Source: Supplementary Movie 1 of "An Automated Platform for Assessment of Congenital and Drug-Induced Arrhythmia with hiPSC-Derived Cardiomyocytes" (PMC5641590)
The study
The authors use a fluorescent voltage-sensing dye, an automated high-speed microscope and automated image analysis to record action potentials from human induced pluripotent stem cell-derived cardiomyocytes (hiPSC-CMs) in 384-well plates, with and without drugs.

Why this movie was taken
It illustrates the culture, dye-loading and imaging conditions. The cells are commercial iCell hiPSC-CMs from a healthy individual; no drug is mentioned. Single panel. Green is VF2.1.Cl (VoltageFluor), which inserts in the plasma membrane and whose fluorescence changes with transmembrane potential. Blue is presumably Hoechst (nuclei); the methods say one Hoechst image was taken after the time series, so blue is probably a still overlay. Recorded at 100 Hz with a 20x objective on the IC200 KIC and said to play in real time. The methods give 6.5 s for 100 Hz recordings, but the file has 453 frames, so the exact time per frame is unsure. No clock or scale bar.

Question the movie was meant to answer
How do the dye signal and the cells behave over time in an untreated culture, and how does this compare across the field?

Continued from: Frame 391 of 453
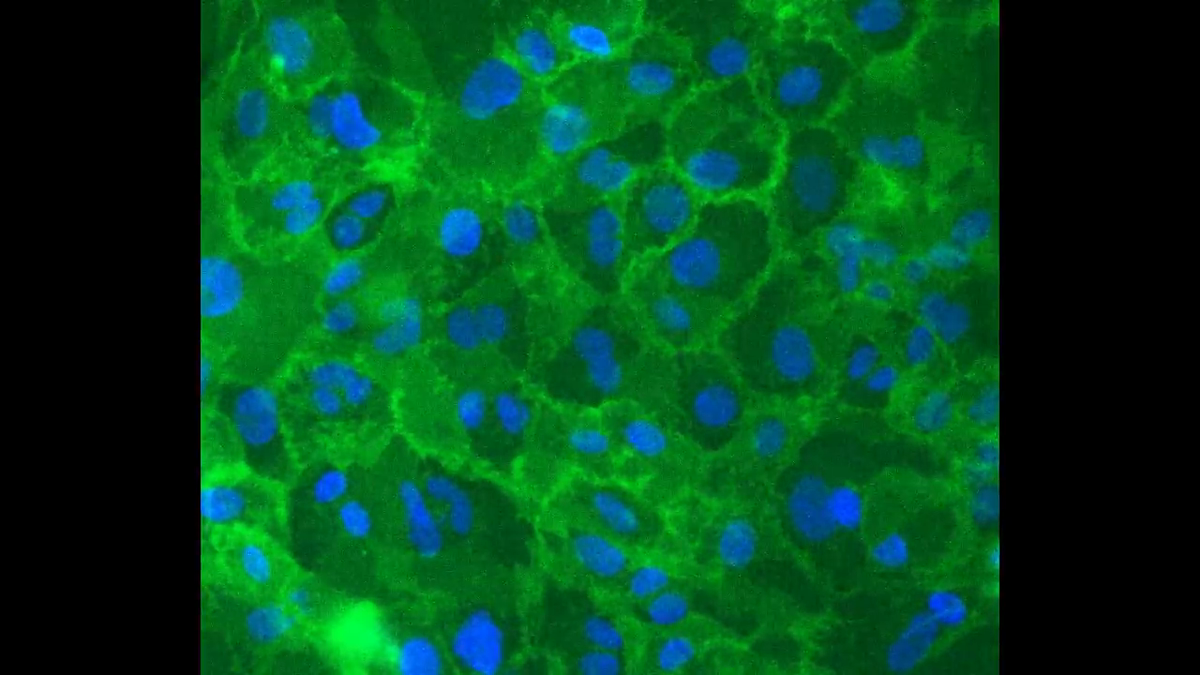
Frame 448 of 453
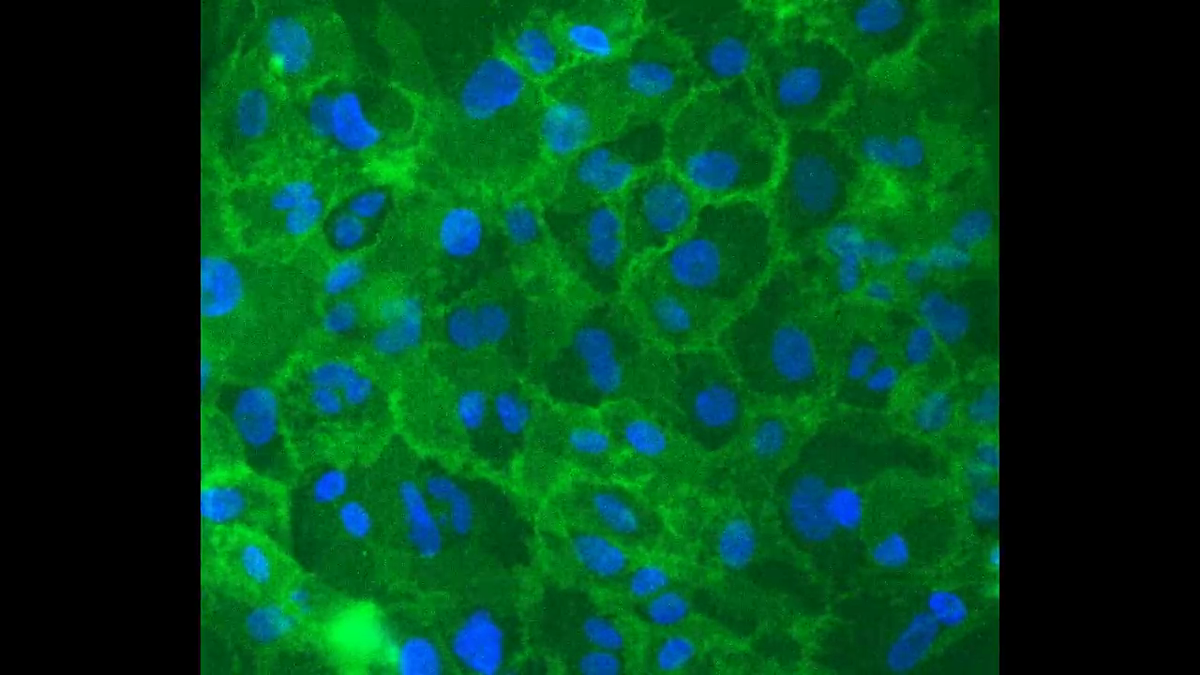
The sheet completes its third repolarization and relaxation, and settles back into diastole. VF2.1.Cl dims further over most cells in roughly the first 15 to 20 frames, then stays nearly level for the rest of this 0.57 to 0.8 s interval, supplying the baseline missing at frame 391. The first two beats levelled off at a similar delay and to the same value, so IKr probably deactivates and leaves weak IK1 opposing small inward currents, as before. A slight creep, about 3% of the action potential's amplitude, hints that diastolic depolarization is starting again.

No cell brightens separately, so there is no visible early or ectopic beat. The cells are now about 1.0 to 1.4 s past their third upstroke; at the earlier cycle length, the next would come near frames 492 to 495, after the movie ends. The regularity therefore still rests on two intervals.

The shifted borders finish returning about 60 frames after the upstroke, so contraction and relaxation have now been seen in all three beats. The small paired-nucleus cell stays dark, so its weak response also spans all three.

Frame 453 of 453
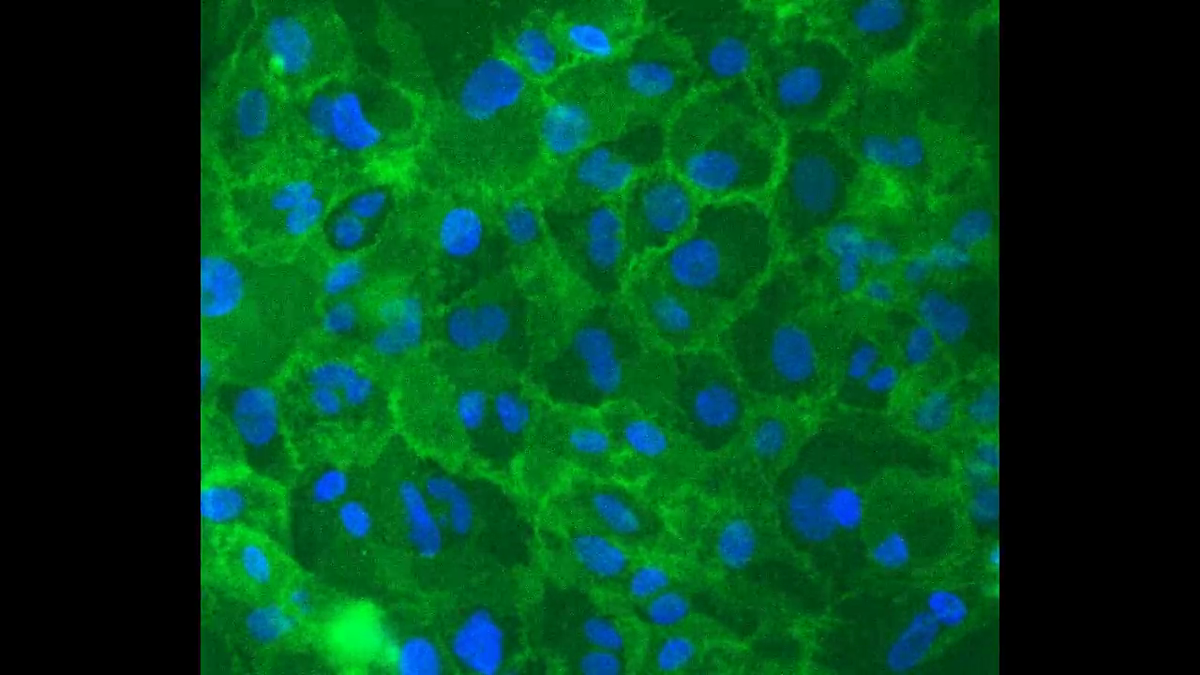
The sheet stays in diastole to the end of the movie. VF2.1.Cl shows no change beyond flicker over these last 0.05 to 0.07 s, and borders hold position. At 107 frames past the third upstroke, the cells are still well short of the earlier 146 to 149 frame cycle, so silence is expected. Weak IK1 and small inward currents are probably still close to balance; the steeper part of the diastolic creep seen before the earlier beats has not yet arrived.

Taken together, this untreated culture fired three shared action potentials, each with slow diastolic depolarization, a fast upstroke, a sloping plateau, a gradual fade and a rest, and no visible extra beats. Each was followed by a contraction that began within about 10 frames and relaxed as the membrane repolarized. That fits spontaneous pacemaking spread through gap junctions, although neither the pacemaker site nor the coupling was seen directly. The small paired-nucleus cell and other dark cells responded weakly but in step throughout; the dye alone cannot separate low loading from poor excitability or a different cell type.

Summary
This confluent hiPSC-cardiomyocyte sheet fires and contracts spontaneously. Its three shared action potentials have upstrokes at about frames 51, 200 and 346, or 0.5–0.7, 2.0–2.9 and 3.5–5.0 s (10–14 ms per frame). The other 100 Hz and 33 Hz movies of the study that use this microscope hold about one frame per exposure, so 10 ms is the likelier value. Before each upstroke VF2.1.Cl creeps up by about 2.5–3.5%, accelerating: diastolic depolarization. It then brightens by about 18% of its resting level, most of the climb taking about three frames, slopes down slowly at first, is half recovered at about 36 frames and 90% recovered at about 53 frames, and levels off.

From other work, inward pacemaker-like currents, opposed by almost negligible IK1 (PMC4315032), bring cells to threshold. Na+ and L-type Ca2+ currents drive the upstroke, Ca2+ current sustains the plateau, and IKr, then IK1, repolarize. Gap junctions probably synchronize the cells. After each upstroke borders shift within about 10 frames, peak at about 25–29 frames and return by about 60, so contraction and relaxation follow each action potential. The movie ends in diastole.

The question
The movie answers most of the question. It shows synchronized beating without drug: VF2.1.Cl is low in diastole, creeps up before each beat (22–49, 151–198, 301–343), is bright at upstrokes (51–52, 200–201, 346–347), fading during repolarization (80, 230, 377) and level again by 151, 301 and 448. Intervals of about 149 and 146 frames, or 1.5–2.1 s, suggest a regular rhythm of about 28–41 beats per minute (40–41 at 10 ms per frame), with no visible extra beats. The baseline returns to the same level after each beat, so bleaching is negligible.

Timing is nearly uniform: action-potential duration differs little between regions, and the side of the field opposite the bright patch leads by only about a third to half a frame in all three beats. Response size is not uniform. It scales closely with how brightly each area is stained at rest, so dark cells change little, and the very bright patch is too near the recording's ceiling to report voltage. The pacemaker site, true conduction speed and the separate currents are not resolved.

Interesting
1. The small paired-nucleus cell brightens by about 12% in every beat, against about 18% for the field, and less than its staining predicts; most of the large multinucleated area responds normally apart from its darkest part. The weak cells keep the shared timing, which could be their own voltage or haze from neighbours. They could hold little dye, be poorly excitable or coupled, or not be cardiomyocytes. I am fairly sure of the weak response, but not its cause. Confocal per-cell ΔF/F, then troponin T and connexin-43 staining or patch clamp of the same cells, would separate these.

2. Borders move in nearly the same pattern in all three beats, but not all at once: the outer border of the cell with the clover-shaped nucleus peaks about 15 frames before the membrane beside the neighbouring bright patch. Cells that depolarize together may shorten at different speeds, or early ones may stretch late ones. The paired-nucleus cell, carried by about 4% of its length, may be passive. I am confident of the movement, less so of who pulls whom. Traction-force and single-cell Ca2+ imaging, with blebbistatin as a control, would test this.

3. The diastolic creep appears in nearly every region, not in one spot. Many cells may be potential pacemakers, as when most isolated iCell cardiomyocytes beat (PMC8699770), or quiescent cells may be carried by coupled neighbours. I am fairly sure of the creep, and that it is shared. Blocking gap junctions, HCN channels or Na+/Ca2+ exchange in turn would separate these.

4. Several cells seem to contain paired, clustered or lobed nuclei. This could reflect incomplete cytokinesis, fusion or overlapping cells. I am fairly sure of the clustering, but not that each cluster shares a cell. Confocal membrane imaging and DNA-content measurement could test this.

